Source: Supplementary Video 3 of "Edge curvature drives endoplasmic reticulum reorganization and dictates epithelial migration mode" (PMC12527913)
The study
The authors grow sheets of MDCK cells (a canine kidney epithelial line) around PDMS stencils of defined shape. Lifting the stencil leaves a gap with convex, concave and flat edges. They compare the cytoskeleton, organelles and migration of cells at edges of different curvature.

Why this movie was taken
It is part of the basic description of how cells behave after the stencil is lifted, here at a concave (negatively curved) edge; a companion movie shows a convex edge. No drug or other perturbation is mentioned. The cells express LifeAct (green), which marks filamentous actin; the black area without cells is the gap. Single panel, fluorescence, 7 frames; the printed clock runs from 00 to 30 min, so about 5 min per frame if evenly spaced. Scale bar 10 µm. The stencil shape used and the exact delay between lifting and the first frame are not stated.

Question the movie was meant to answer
How do actin organisation and the shape of the cell edge change over time, if at all, at a concave gap edge?

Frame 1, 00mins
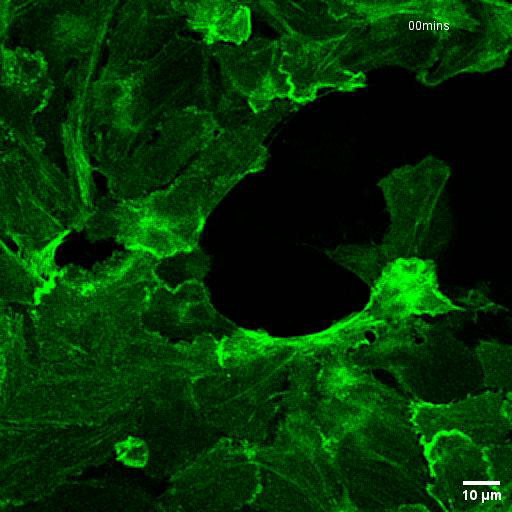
MDCK cells form a sheet held together by cadherin junctions that couple each cell's actin to its neighbour's. At a free edge, two actin machines can close a gap. Branched actin pushes out flat lamellipodia that crawl over the substrate, while bundled actin with myosin II can form a cable along the rim. In earlier work on MDCK gaps, contractile cables were strongest and unbroken at concave edges, which advanced fastest, whereas convex edges made more persistent lamellipodia (PMC4510701). The movie asks whether cells at a concave edge build or keep such a cable, and whether the edge changes shape with it.

At the first time point the edge already differs from place to place. Along the deepest part of the bay, the cells hold dense, parallel F-actin bundles that follow a smooth arc for roughly 40 µm, as expected of an edge under tension, though LifeAct shows neither myosin nor force. On the opposite rim, cells instead carry actin-rich, scalloped fronts, probably lamellipodial, separated by stretches with little edge actin. Beside the arc, an actin-rich cell with a ruffled margin anchors one end of the bundles, and a thin, fan-shaped lamella reaches into the gap nearby. Behind the edge, cells carry stress fibres and jagged, actin-rich borders, with holes between some, so the sheet is not fully sealed. Because the delay since lifting is unknown, the cable may have formed before filming.

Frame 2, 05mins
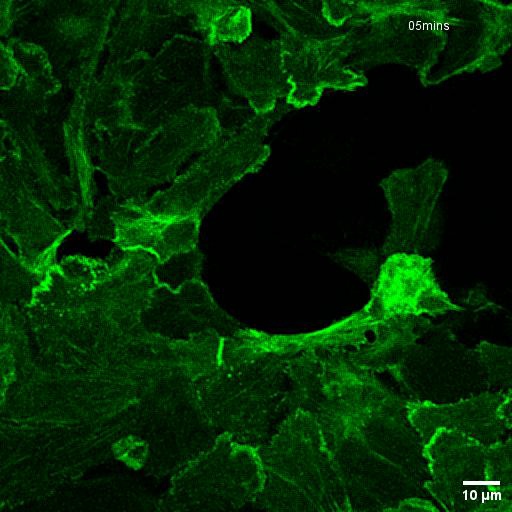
The cells along the deepest part of the bay keep their actin cable while cells around it remodel quickly. The parallel F-actin bundles still follow the same smooth arc, and the rim there has moved by no more than about 1 µm. That fits a stable cable under tension, or one whose pull is balanced by adhesions and neighbouring cells; five minutes cannot tell these apart. Other parts of the edge are already giving way: the adjoining side has drawn back by about 1-2 µm as faint fringes withdraw, and the long lamella beside the anchoring cell has lost a few micrometres of its thin flank.

At one end of the arc, a ragged, actin-rich border has become a short, straight line, perhaps a junction pulled taut. Farther along the rim, a cell's diffuse actin has resolved into bundles converging on the gap edge, so contractile actin may be assembling there too. The anchoring cell now shows a denser, more even actin mesh, though a small focus shift could contribute. On the opposite rim, the scalloped lobes are rounder, as lamellipodia might become while they remodel.

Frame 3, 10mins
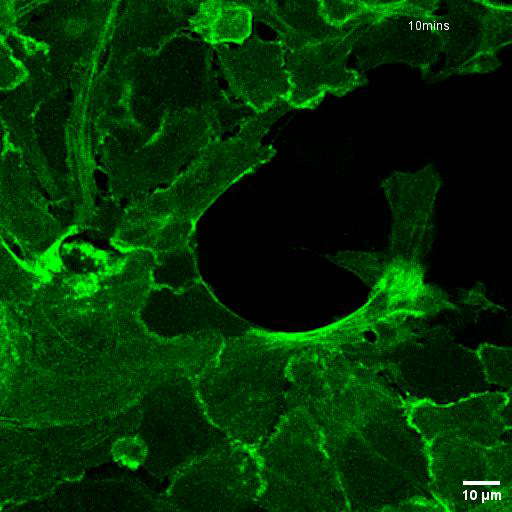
The cells lining the bay now share a more continuous actin edge, and its deepest part has begun to move. The thick bundles there have packed into a tighter band and the rim has advanced by about 1 µm, while a thin F-actin line runs from cell to cell up the adjoining side, where the rim was fainter and has drawn back by about 1-2 µm in places. A rim that advances at the bottom and withdraws at the side fits a cable pulling out irregularities. Crawling or movement of the whole sheet could also carry the edge, and sharper borders across the sheet mean a focus shift may add to the apparent continuity.

The anchoring cell's dense mesh has given way to fibres that run into the cable, as if tension were aligning them. Its neighbouring lamella has narrowed further. On the opposite rim, the notches between lobes have partly filled and the front has moved forward slightly, so protrusion there continues. Behind the edge, a hole has almost filled, its open area falling from about 60 to 10 µm², as an actin-dense crescent forms along it, probably local resealing by cells spreading into it.

The straight junction and converging bundles I noted at 5 min were transient: one is ragged again, the other has faded.

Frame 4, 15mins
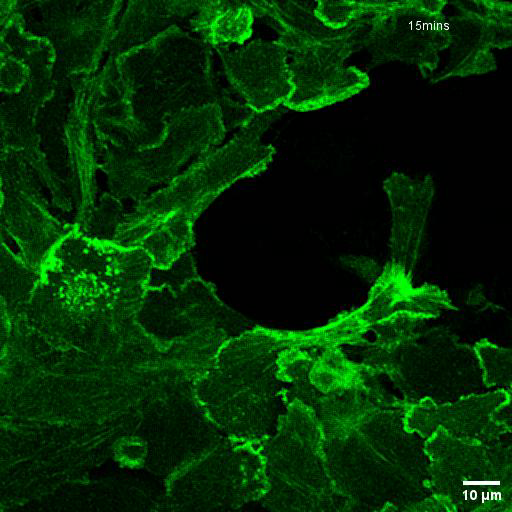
The cells at the deepest part of the bay still hold their cable, but it is no longer the tight band of 10 min. Its F-actin has separated into several strands, and small ruffles push about 1-2 µm into the gap near the anchoring cell, so branched-actin protrusion probably coexists with the cable. The bottom of the arc has crept forward by another half micrometre or so. Directly behind it, cells have suddenly gathered F-actin into a lobed border and a dense, rounded cluster where there was only diffuse signal, perhaps ruffles at their contacts or apical actin coming into focus.

The thin actin line I described along the adjoining side is now fainter and ragged, so that continuity was short-lived or partly focus-dependent. Farther up, a cell there has broadened its actin-rich free margin. On the opposite rim, the lobes have merged into a wide, smooth, actin-dense front that has advanced by nearly 2 µm, consistent with lamellipodial crawling, while a hole has widened between that cell and its neighbour.

Behind the edge, the older hole has closed: cells now meet along a thick actin border, supporting resealing. Actin beside it has broken into puncta, perhaps microvilli or remnants of the earlier accumulation. The anchoring cell's long lamella has narrowed and the short, pointed one has pulled back by 4-5 µm, while a small fan spreads from the cell's base.

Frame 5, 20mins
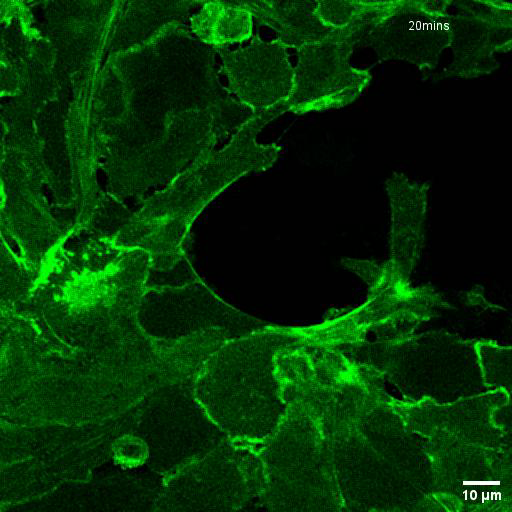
The cells lining the bay now share a smooth, continuous actin rim. The thin F-actin line, which had become ragged, has returned along the adjoining side, and the strands at the bottom of the arc have packed together again as the rim there advances by about 1 µm. Where the side was lobed and ruffled, it has become a clean curve that meets cell-cell borders at small nodes, as expected if contractile actin is linked through junctions. One such node sits about 2-3 µm farther from the gap, but a faint actin fringe remains outside it, so the actin line has drawn in more than the membrane. Ruffles persist beside the anchoring cell, and the actin cluster behind the arc now includes a star-like focus.

On the opposite rim, the dense band of the broad front has thinned, yet the front has still moved forward by about 1.5 µm. Next to it, a notch crossed by a fine strand has widened, probably leaving a retraction fibre. Rounded holes have widened between nearby cells, suggesting tension across the sheet. Fainter stress fibres and denser, possibly microvillar actin suggest a more apical focus, which could exaggerate the smoothing. The hole that closed behind the edge stays filled, although its thick border is now interrupted.

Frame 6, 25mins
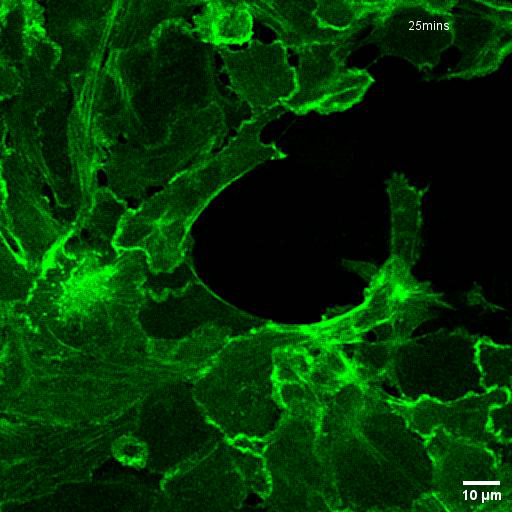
The bay keeps its actin cable, but the cells sharing it are renegotiating their contacts. F-actin still lines the deepest arc, which has crept forward by less than half a micrometre, and the adjoining side remains smooth. At the node between them, however, the rim no longer looks continuous, and the faint actin fringe outside it has become clearer, probably a thin lamella. The adjoining cell now has an actin-rich, lobed border facing its neighbour, while the nearby straight junction has become wavy. That suggests lower local junctional tension or overlapping membranes.

On the opposite rim, cells have broadened actin-rich fronts and the main one has advanced by about 1 µm, consistent with continued crawling, while a spur beside the retraction fibre has sharpened to a point. Holes between cells there keep widening, one now separated from the gap by only a thin strand. The anchoring cell's cable strands have loosened and its lamella has narrowed slightly again.

Stress fibres are clearer and the dense actin patch behind the edge now shows fine radiating filaments, so focus is probably more basal; some of the smoothness and continuity I noted at 20 min may have depended on focus.

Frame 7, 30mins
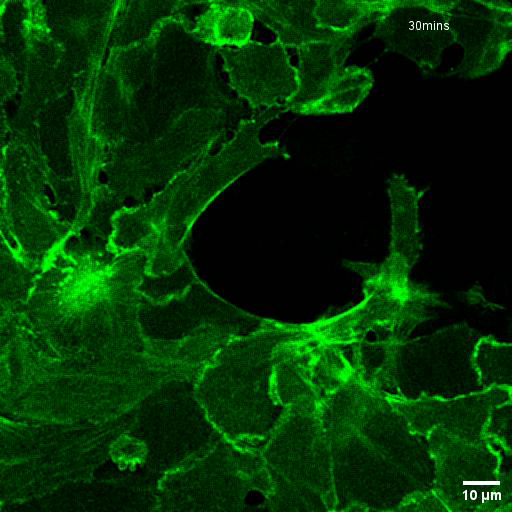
The cells lining the bay end the half hour with an F-actin cable intact, and the deepest arc now lies about 4 µm farther into the gap than at the start. It got there in small steps, about half a micrometre in this interval. At the node, the outer fringe has faded and a smooth rim again links the deep arc to the adjoining side, so the break I saw at 25 min was brief or focus-dependent. Beside the anchoring cell, ruffles have shrunk against a cleaner edge bundle, while inner strands now converge with the actin cluster behind the arc, as if cable and junctional actin were joining.

Tension probably still spans the sheet: the long junction behind the anchoring cell has straightened, and the largest hole near the opposite rim has widened, with a fine beaded strand between it and the gap. On the opposite rim, the spur has thinned to a beaded tip as if retracting, and the main actin-rich front has dimmed slightly while still edging forward. A rounded cell within the sheet has formed small blebs.

Overall, the concave edge keeps a persistent cable with transient protrusions and advances at roughly 8 µm per hour at its deepest point. Cable contraction, crawling beneath the cable or movement of the sheet could each drive this; LifeAct cannot distinguish them.

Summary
MDCK cells at a free edge can pull on a shared actin cable along the rim or crawl with branched-actin protrusions. Both appear to operate here. At 0 min the deepest part of the bay carries dense parallel F-actin bundles about 40 µm long, ending in an actin-rich cell, while the adjoining side is lobed. The bundles pack tightly at 10 min and loosen at 15 min as ruffles appear beside the anchoring cell and F-actin gathers just behind the arc. By 30 min the densest part is about a third shorter, but a thin actin line continues the rim and the adjoining side is smooth. The deepest rim advances about 3-5 µm in small steps, while the adjoining side withdraws by about 2-5 µm. The lamella near the anchoring cell narrows to about half its width. On the opposite rim, scalloped lobes merge into one broad front that advances about 5-6 µm.

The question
Partly answered. Cells at this concave edge keep bundled F-actin along the rim from 0 to 30 min, but its thickness and continuity change. Thick bundles remain at the deep arc, becoming shorter, while a thin bundle appears on the adjoining side (10 min), becomes ragged (15 min) and is clear again at 20-30 min. The edge becomes smoother and stays concave, through slight advance at the bottom and withdrawal at the side; 0 and 30 min show this best. Small, transient protrusions coexist with the bundles, as reported for concave MDCK edges before (PMC4510701). Focus changes affect apparent brightness. The companion movie of a convex edge shows a broad lamellipodium spreading, but also thick bundles along parts of that edge. One example of each, without myosin or force measurements, cannot show that curvature causes the difference.

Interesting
First, a hole behind the edge, about 17 µm wide, is nearly filled by 10 min and closed by 15 min. Actin there goes from a thick crescent (10 min) to puncta (15 min) to a dense, then radiating patch (20-30 min). This could be local resealing followed by apical actin reorganisation. Filling is fairly certain; the actin sequence may partly reflect focus. Z-stacks with membrane and ezrin markers would test it.

Second, the dense bundle shortens toward the anchoring cell while that cell's neighbouring lamella narrows, and an actin cluster that appears behind the arc at 15 min ends up joined to the cable. Contraction may draw actin toward strong adhesions and junctions, or filaments may simply disassemble at the far end. I am moderately sure of the shortening, not of its cause. Myosin II and paxillin imaging, plus laser cuts, would separate these.

Third, rounded holes open between cells near the opposite rim, small at 10 min and wide by 20-30 min, beside the cell whose front is advancing. Its crawling may pull it off its neighbour, junctions may yield to tension across the sheet, or adhesion may be weak. The opening is clear. E-cadherin imaging with myosin or Arp2/3 inhibition would test the cause.

